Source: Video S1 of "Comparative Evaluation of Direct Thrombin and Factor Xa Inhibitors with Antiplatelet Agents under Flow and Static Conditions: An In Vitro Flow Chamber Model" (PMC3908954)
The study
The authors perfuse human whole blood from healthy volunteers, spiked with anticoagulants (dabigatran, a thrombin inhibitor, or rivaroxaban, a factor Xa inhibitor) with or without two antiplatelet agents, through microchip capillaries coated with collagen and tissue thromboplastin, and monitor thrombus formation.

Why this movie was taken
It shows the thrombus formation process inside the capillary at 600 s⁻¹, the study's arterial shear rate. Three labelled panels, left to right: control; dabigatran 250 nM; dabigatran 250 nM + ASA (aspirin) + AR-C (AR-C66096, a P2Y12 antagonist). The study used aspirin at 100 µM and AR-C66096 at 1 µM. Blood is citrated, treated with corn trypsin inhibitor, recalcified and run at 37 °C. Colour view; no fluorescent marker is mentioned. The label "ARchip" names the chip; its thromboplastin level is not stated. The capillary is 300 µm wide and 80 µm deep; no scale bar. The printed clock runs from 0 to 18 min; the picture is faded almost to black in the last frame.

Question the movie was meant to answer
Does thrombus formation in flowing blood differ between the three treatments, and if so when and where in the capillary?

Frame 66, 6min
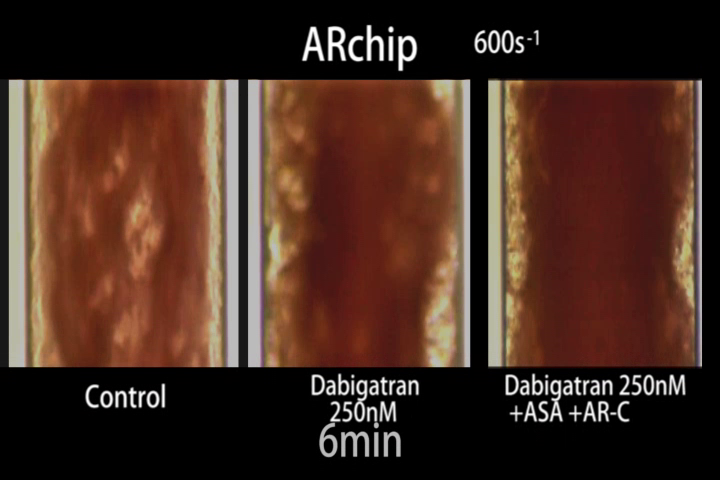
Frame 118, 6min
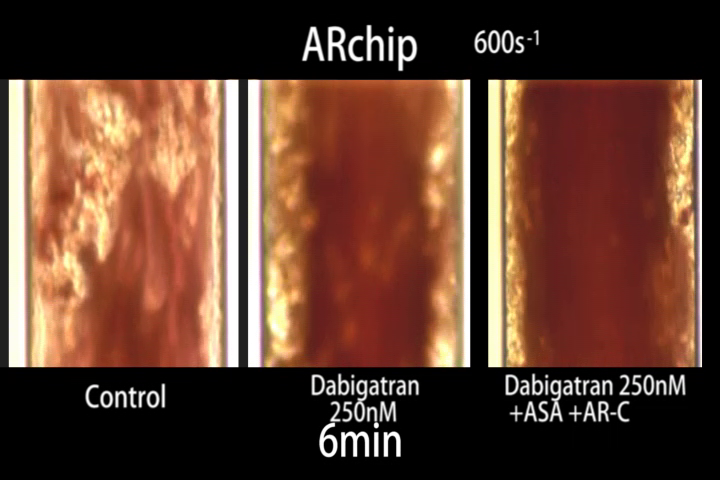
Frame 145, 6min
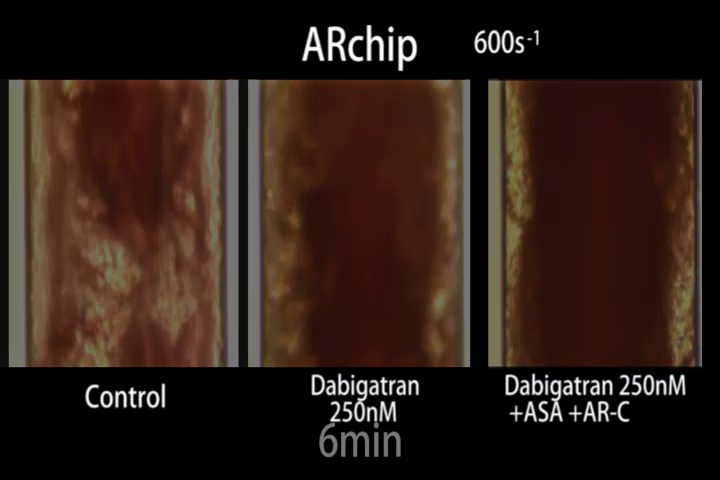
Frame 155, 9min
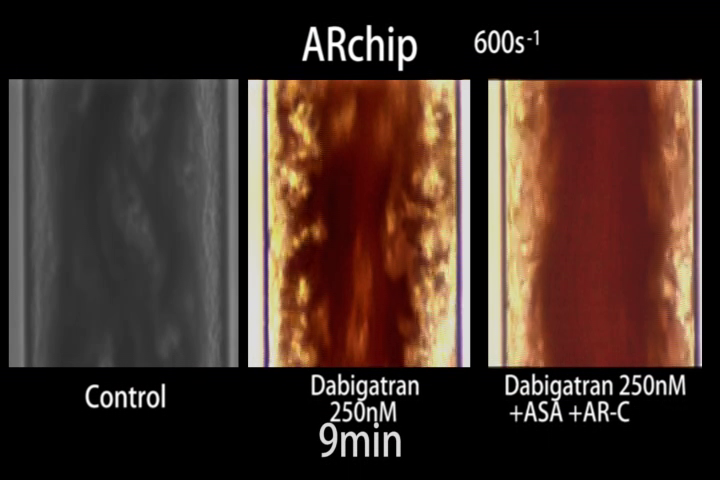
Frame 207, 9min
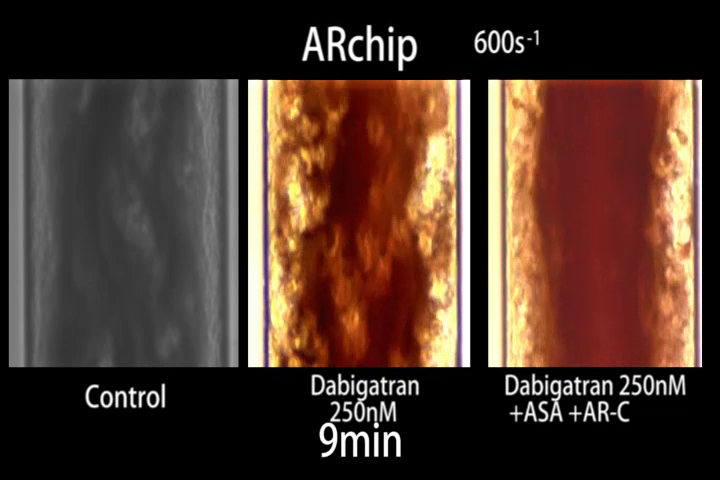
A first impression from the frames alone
Triple-treated thrombus grows inward from both side walls at similar depth, without visible runaway as the lane narrows. Seen: wall layers thicken from roughly 35 to nearly 60, 70 and 90 µm at 6, 9, 12 and 18 min. They stay similar on both sides, and no bulky island appears mid-lumen. Known: if pump flow is constant, narrowing the lane to about two fifths of its width raises velocity and shear, which often promotes von Willebrand factor-dependent capture. Inference: growth did not accelerate, and was if anything slower after 9 min. Without thrombin, thromboxane and P2Y12 signalling, new platelets may fail to bond as shear rises, or deposition may be limited to low-shear corners and side walls. Why the coated floor and roof stay free of bulky aggregates is not explained. Thin layers there could be hidden by haemoglobin.

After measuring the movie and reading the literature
Clot layers thicken from both channel sides
In one flow channel of blood treated with three clot-blocking drugs, pale clot layers thickened from both side edges without visibly speeding up between the five filmed times, while no thick clump was visible in the red centre at 6 to 12 minutes; why is untested.

First, what cannot be tested: local shear, flow, depth and single-drug effects. There is 1 triple-treated capillary and no second movie, so any cause is inference.

Human blood carrying a thrombin inhibitor, aspirin and a P2Y12 antagonist was pushed through a channel 300 µm wide and 80 µm deep. The first reader saw pale clot thicken from both sides and a clear red lane narrow without runaway.

The visible description holds. Layers average about 28, 55, 67 and 88 µm at 6, 9, 12 and 18 min, similar left and right, and the lane falls to about 124 µm. Growth is fastest at 6-9 min, more than double the 0-6 min average, then slows to about 4 µm/min at 3 of 3 thresholds. Widths carry about +/-8 µm error, and local left and right depths are anticorrelated at 6 min. Each clip is a scan along the channel, so continuous growth is never recorded.

The lane shows no bulky clumps at 6-12 min. The same stack finds strong ones in control and dabigatran lanes. Simulated 20 µm thick clumps would have been detected under transmitted light, but blurred 5 µm ones would not; lane brightness also stays flat. At 18 min edge clumps push into the upper part of the scan.

This conflicts with the paper's confocal image of triple-treated blood at a higher dabigatran dose, which shows many mid-channel clumps plus edge bands. Dose, time, chip or thinness may explain it. Only the ceiling is coated, behind the blood, so thin mid-ceiling deposits could be missed. The centre is therefore free of visible thick clumps, not proven bare.

Edge growth has a simple candidate cause. Calculated shear near the ceiling corners and on the side walls is about half that at mid-ceiling (306 and 339 versus 622 s-1). Wall-side thrombi under anticoagulants were already described in this chip type. Fading of bonds as shear rises remains a rival.

General absence of runaway is not supported. The paper's pressure data for this drug mix show closure from +10 to +80 kPa in about 3 min, starting near 16 or 19.5 min depending on chip. A full-depth 127 µm lane adds only about 2 kPa, so steep closure may lie outside the filmed scans.

Verdict: a correct measurement of edge deposition of a known kind. The paper reports part of it as reduced intraluminal extension. What is left is a width series from one capillary; low interest.

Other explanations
1. Shear-limited bonding (the reader's main idea), about 20%. For: slower growth after 9 min although calculated mid-ceiling shear rises to about 1770 and mean side-wall shear to about 1100 s-1 at 127 µm full depth; centre free of thick clumps at 6-12 min, unlike control and dabigatran alone; aspirin thrombi at high shear detached more in another device. Against: 1 capillary, no single-drug arm, local shear unmeasured, layers never stop growing.
2. Mid-ceiling clumps present but unseen, about 12%. For: Fig 2C; ceiling lies behind the blood. Against: injection test and flat lane brightness exclude about 20 µm clumps under transmitted light at 6-12 min. Thin deposits remain possible.
3. Uneven coating, about 5%. A 15x15 mm patch spans the 300 µm width.
4. Exposure, focus or scan mismatch making the trend, about 3%. Three thresholds agree, but they do not exclude exposure changes.
Separate question, whether runaway is absent altogether: Fig 1C,D read by eye gives T10 and OT for this drug mix at 600 s-1 of about 16 and 18.5 min (HTP) or 19.5 and 22.3 min (LTP), so +10 to +80 kPa takes about 3 min. That argues against general absence. A full-depth 127 µm lane adds only about 2 kPa, so steep closure may simply not be filmed.

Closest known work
Nearest: PMC5547037 (opened by keyword passages): same AR chip type, 10 µl/min, 600 s-1, images at 3, 6, 9 min; thrombi 'formed at the wall side' were thicker with rivaroxaban and apixaban than with warfarin, dabigatran resembling warfarin. Wall-side thrombi under anticoagulants are thus known. Left over: the width series to 18 min in a triple-treated sample, from one capillary.
PMC7602342 (passages): ceiling coated, 10 µl/min, run to 80 kPa; thrombocytopenia.
PMC3880267 (passages): aspirin and detachment depend on shear; stenotic device.
PMC13218622 (passages): thrombin, ADP and TXA2 inhibited at 300 and 1500 s-1 with a shear model; my search words returned no corner or side-wall passage.
PMC11885686 (passages): T-TAS review; no matching layer growth in passages seen.

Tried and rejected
- My first reading, that Fig 2C-like thick clumps are probably hidden by haemoglobin at 6-12 min: narrowed after the injection and brightness tests to thin, sparse or later deposits.
- Within-clip growth curves: clips are lengthwise scans.
- Registering 0 to 6 min to see whether the faint spot predates perfusion: failed, r 0.18 against runner-up 0.16.
- Lane flow from frame-to-frame motion: fixed pattern dominates (r about 0.91-1.00 at zero shift), so flow is unmeasured.
- Outside-glass reference for exposure: red and green saturate at about 242; blue varies 195-215.
- Two scripts crashed (a check wholly; a check after the duct calculation), replaced by checks.
- Chip type from when panels turn grey: not decisive.
- Searches for corner-first thrombus in rectangular channels: no direct match.

